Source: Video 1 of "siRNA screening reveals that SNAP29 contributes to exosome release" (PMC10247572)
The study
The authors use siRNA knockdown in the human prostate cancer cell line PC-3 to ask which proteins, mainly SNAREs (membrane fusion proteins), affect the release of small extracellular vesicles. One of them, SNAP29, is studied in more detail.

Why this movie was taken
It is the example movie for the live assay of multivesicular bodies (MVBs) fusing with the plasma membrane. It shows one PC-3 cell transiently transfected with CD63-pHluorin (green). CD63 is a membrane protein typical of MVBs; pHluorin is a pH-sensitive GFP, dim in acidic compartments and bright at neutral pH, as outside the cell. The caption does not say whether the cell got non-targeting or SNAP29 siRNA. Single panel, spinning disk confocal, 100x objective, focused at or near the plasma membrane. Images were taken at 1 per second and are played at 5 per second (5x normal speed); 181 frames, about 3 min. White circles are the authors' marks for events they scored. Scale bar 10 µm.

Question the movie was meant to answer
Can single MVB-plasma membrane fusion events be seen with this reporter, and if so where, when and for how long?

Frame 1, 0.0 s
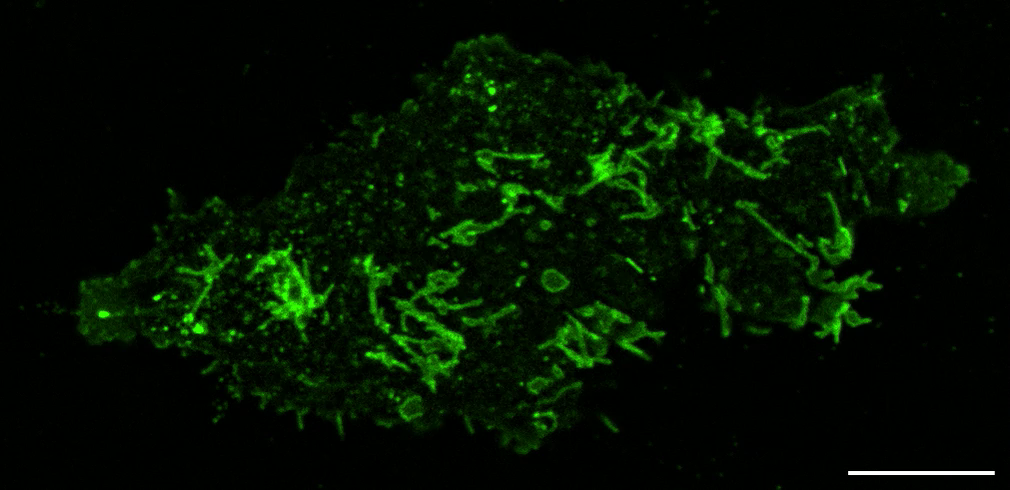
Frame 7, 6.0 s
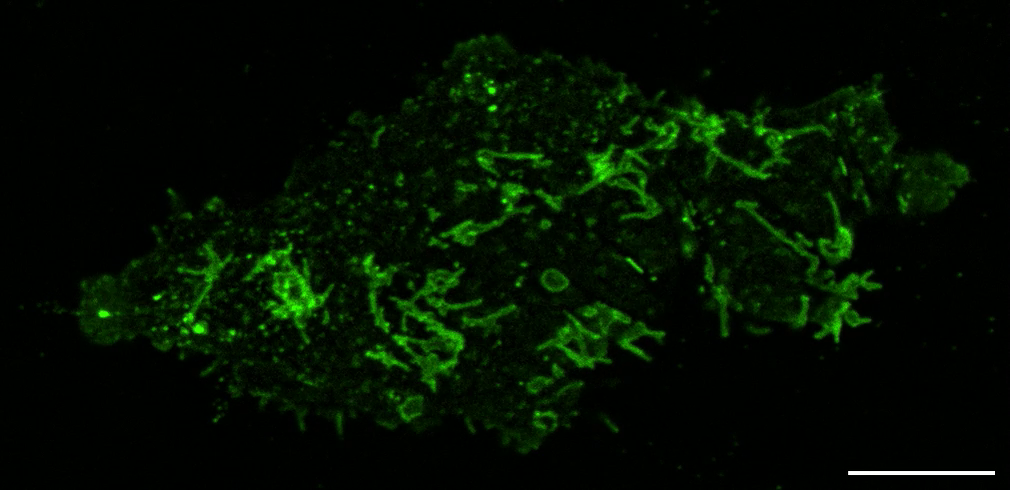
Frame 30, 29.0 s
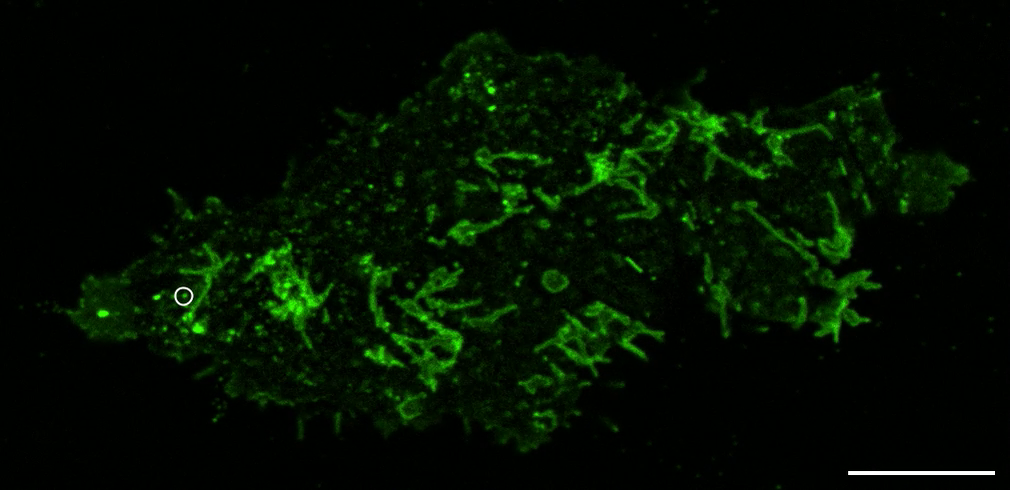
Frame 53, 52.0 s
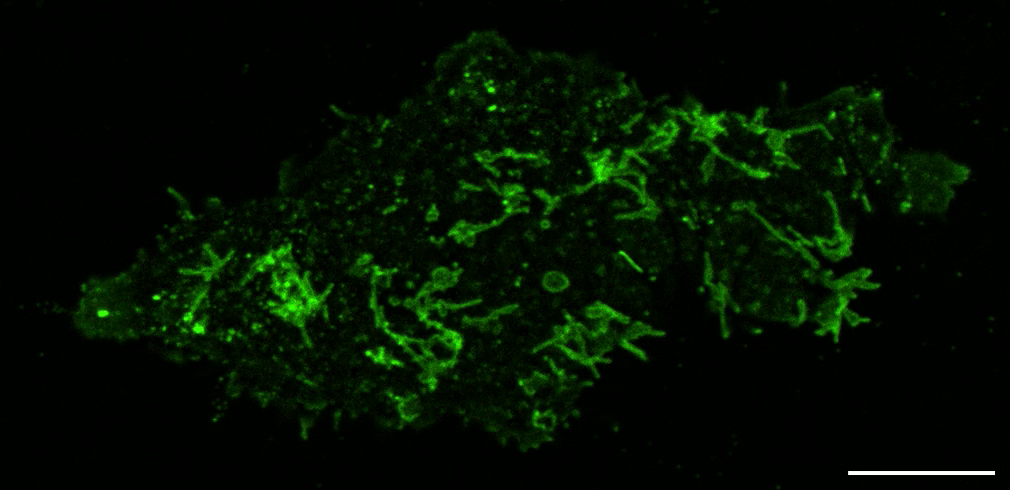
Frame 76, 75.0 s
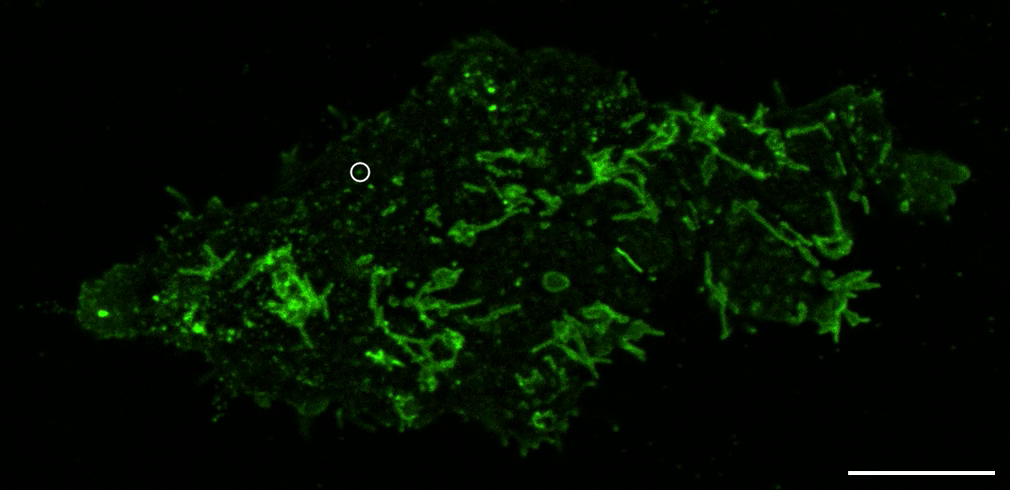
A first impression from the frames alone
A straight CD63-bearing strip grows slowly at one end, bends, then joins a spot beyond its fixed end. Seen: the strip is short and straight at 0 s, about twice as long by 98 s and about 4 µm long by 144 s by the notes' measurements. It grows only at the end facing away from the gap, then bows. The spot beyond its fixed end elongates and touches it by about 154-167 s. Inference: mean growth is roughly 1 µm per minute, far slower than typical motor-driven tubule pulling, and it is straighter and more isolated than the branched ridges. It could be a narrow membrane fold over an actin bundle, a groove following a fibrillar adhesion, a protrusion trapped under the cell, or a neutral tubule connected to the surface. A tubule fed by recently fused CD63 membrane would be the most novel reading, but nothing here shows such feeding.

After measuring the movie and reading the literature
A fine membrane strip grows under a cell
In one prostate cancer cell, one very thin, bright strip in the cell's footprint grows in bursts from about 1.3 to 3.5 µm at one end and later closes the gap to a short piece at the other; coarser membrane ridges in the same cell can do much the same, and what the strip is made of was not tested.

What the strip is made of could not be tested: there is no actin label, z-stack or acid wash, and no second movie. What follows is one strip in one cell.

The strip is real and lengthens. It lies in the footprint of the cell's main body, near the dark notch before the smaller lobe, and was the thinnest line found in 5 of 5 sampled frames: 0.24-0.25 µm wide, where lines in this cell are typically 0.33-0.36. One end stays put. The other waits 30 s, then advances in bursts of up to 2.5 µm/min with a small retreat between, taking the strip from 1.3 to 3.5 µm by 145 s. Its signal rises 1.9-fold raw and 2.4-fold after bleach correction, while corrected signal per µm stays at 8.3-9.9k, so label is added rather than spread thinner.

Two parts of the first report change. The strip does not bend: what has been laid down holds its course to about 20 nm for two minutes, and the curve is the path the tip took. And the steady 1 µm per minute is an average over bursts and reversals. The join is seen at 156-168 s, but one plane cannot tell two pieces meeting from a dipped base rising into focus.

Focus is a weak explanation for the growth. The width of the fixed part, a built-in focus gauge, is the same at rest, during all three advances and in the first retreat, and the growing tip is no wider. Against this, the tip edge does soften from 0.14 to 0.20 µm as it grows, weak correlations with focus remain, and the last retreat is partly fading.

The count tempers the story. Of 24 straight segments followed for a minute or more, three gained over 1.4 µm at essentially one end, and the other two are coarser ridges, one of which reaches a bright spot. So one-ended growth does not identify a filopodium. A filopodium-like protrusion under the cell remains slightly preferred because the strip is so thin and straight, and one edge protrusion grew at a similar rate; it carries twice that protrusion's label per µm, which is unexplained. A narrow fold is the close rival.

Feeding by MVB fusion has almost no support: the circled sites are over 20 µm away, though my fusion detector was unusable.

The paper does not describe this; Fig. 9A shows an unmarked line there. The nearest paper opened, PMC12803517, already shows filopodia forming with this kind of reporter.

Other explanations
(a) Narrow surface fold, ridge or groove pressed against the glass that zips open at one end, including one along a fibrillar adhesion: about 30%, raised. For: 2 of the other 23 tracked segments, both ridges, grow this way and one reaches a spot; fixed course. Against: much thinner and straighter than the ridges. Not separable from the preferred reading with these data.
(b) Surface-open tubule running into the cell: about 15%. For: optical-limit width, bright (neutral) lumen, constant label per length. Against: held to about 20 nm rms for 2 min. That motor-pulled tubules are usually faster is general knowledge, not tested.
(c) Pre-existing tilted strip coming into focus: about 10%. Against: width of the fixed body, used as a focus gauge, is steady at 0.249-0.252 µm through still phase, advances and first retreat (sd 0.006), and the moving tip is no wider than the body; one end only moves; in the first advance the edge (0.16 µm) is as sharp as the optics allow (0.245 µm FWHM predicts about 0.175). For: edge softens to 0.19-0.20 µm in the later advances; weak correlations remain (tip speed with body width r = -0.32, tip position with body width 0.38, tip speed with change in a regional focus measure 0.27). A steep dip at the tip is not excluded; focus probably contributes to the last retreat and perhaps the join.
(d) Drift, bleaching or saturation: about 2%.
(e) Fed by a nearby MVB fusion: about 3%. 0 of the 3 circled sites checked is within 20 µm (20.5, 21.5, 31.4 µm). One unmarked spot 3.3 µm from the fixed end peaks at about 10 s and fades by about 40 s, with growth from about 30 s at the opposite end. My fusion detector was not usable, so absence of fusion is not shown.

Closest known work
Nearest opened: PMC12803517 (passages; eLife 2026, Secreted exosomes induce filopodia formation). Same: a CD63-pHluorin reporter in live cancer cells shows filopodia forming, there shortly after MVB fusion. Differs: HT1080, fusion identified at the cell edge, 10 s per frame. Left as new here: one strip within the footprint growing inward in bursts along a fixed course, seen at 1 s per frame, with no fusion tied to it and no proof that it is a filopodium.
PMC4167701 (passages opened): filopodia shaft adhesions overrun by the lamellipodium keep their radial actin bundles in the ventral membrane. Same: straight filopodial structures under a cell. Differs: integrin/actin markers, inherited from the edge.
PMC7190671 (passages opened): CD63-pHluorin deposits with filopodia and retraction fibres; no growing strip under a cell in the passages read.
PMC5839777 (opened by search words, no match): assay paper only.
PMC6689027 (abstract; opened in a check, no match): filopodia adhesion; no rate used.
PMC5537229, PMC6912536 (search openings only): plasma-membrane tubules; leads for rival (b), not tests.

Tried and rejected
Brightness-pattern matching to locate where membrane is inserted: basal 1 µm gives lags from -0.34 to +0.31 µm with correlations down to 0.48, so it does not decide; only the middle stretch is stable (0.87 or better). Sudden-brightening detector: 134 hits, mostly moving ridges and the tip, unusable, so no claim about absence of fusion. Spot-size fit as an optical check: broad (5th percentile 0.26, median 1.3 µm), rough guide only. Edge-protrusion flux at 110 s failed (negative) and was dropped; 130 and 140 s kept. Whole-image shift reaches 1.9 px by 180 s but the local ring and the fixed end do not follow it. Bleach correction uses whole-image brightness, which cell movement also affects, so raw values are given too. My first idea that one-ended growth marks the strip as unusual was rejected by the count.

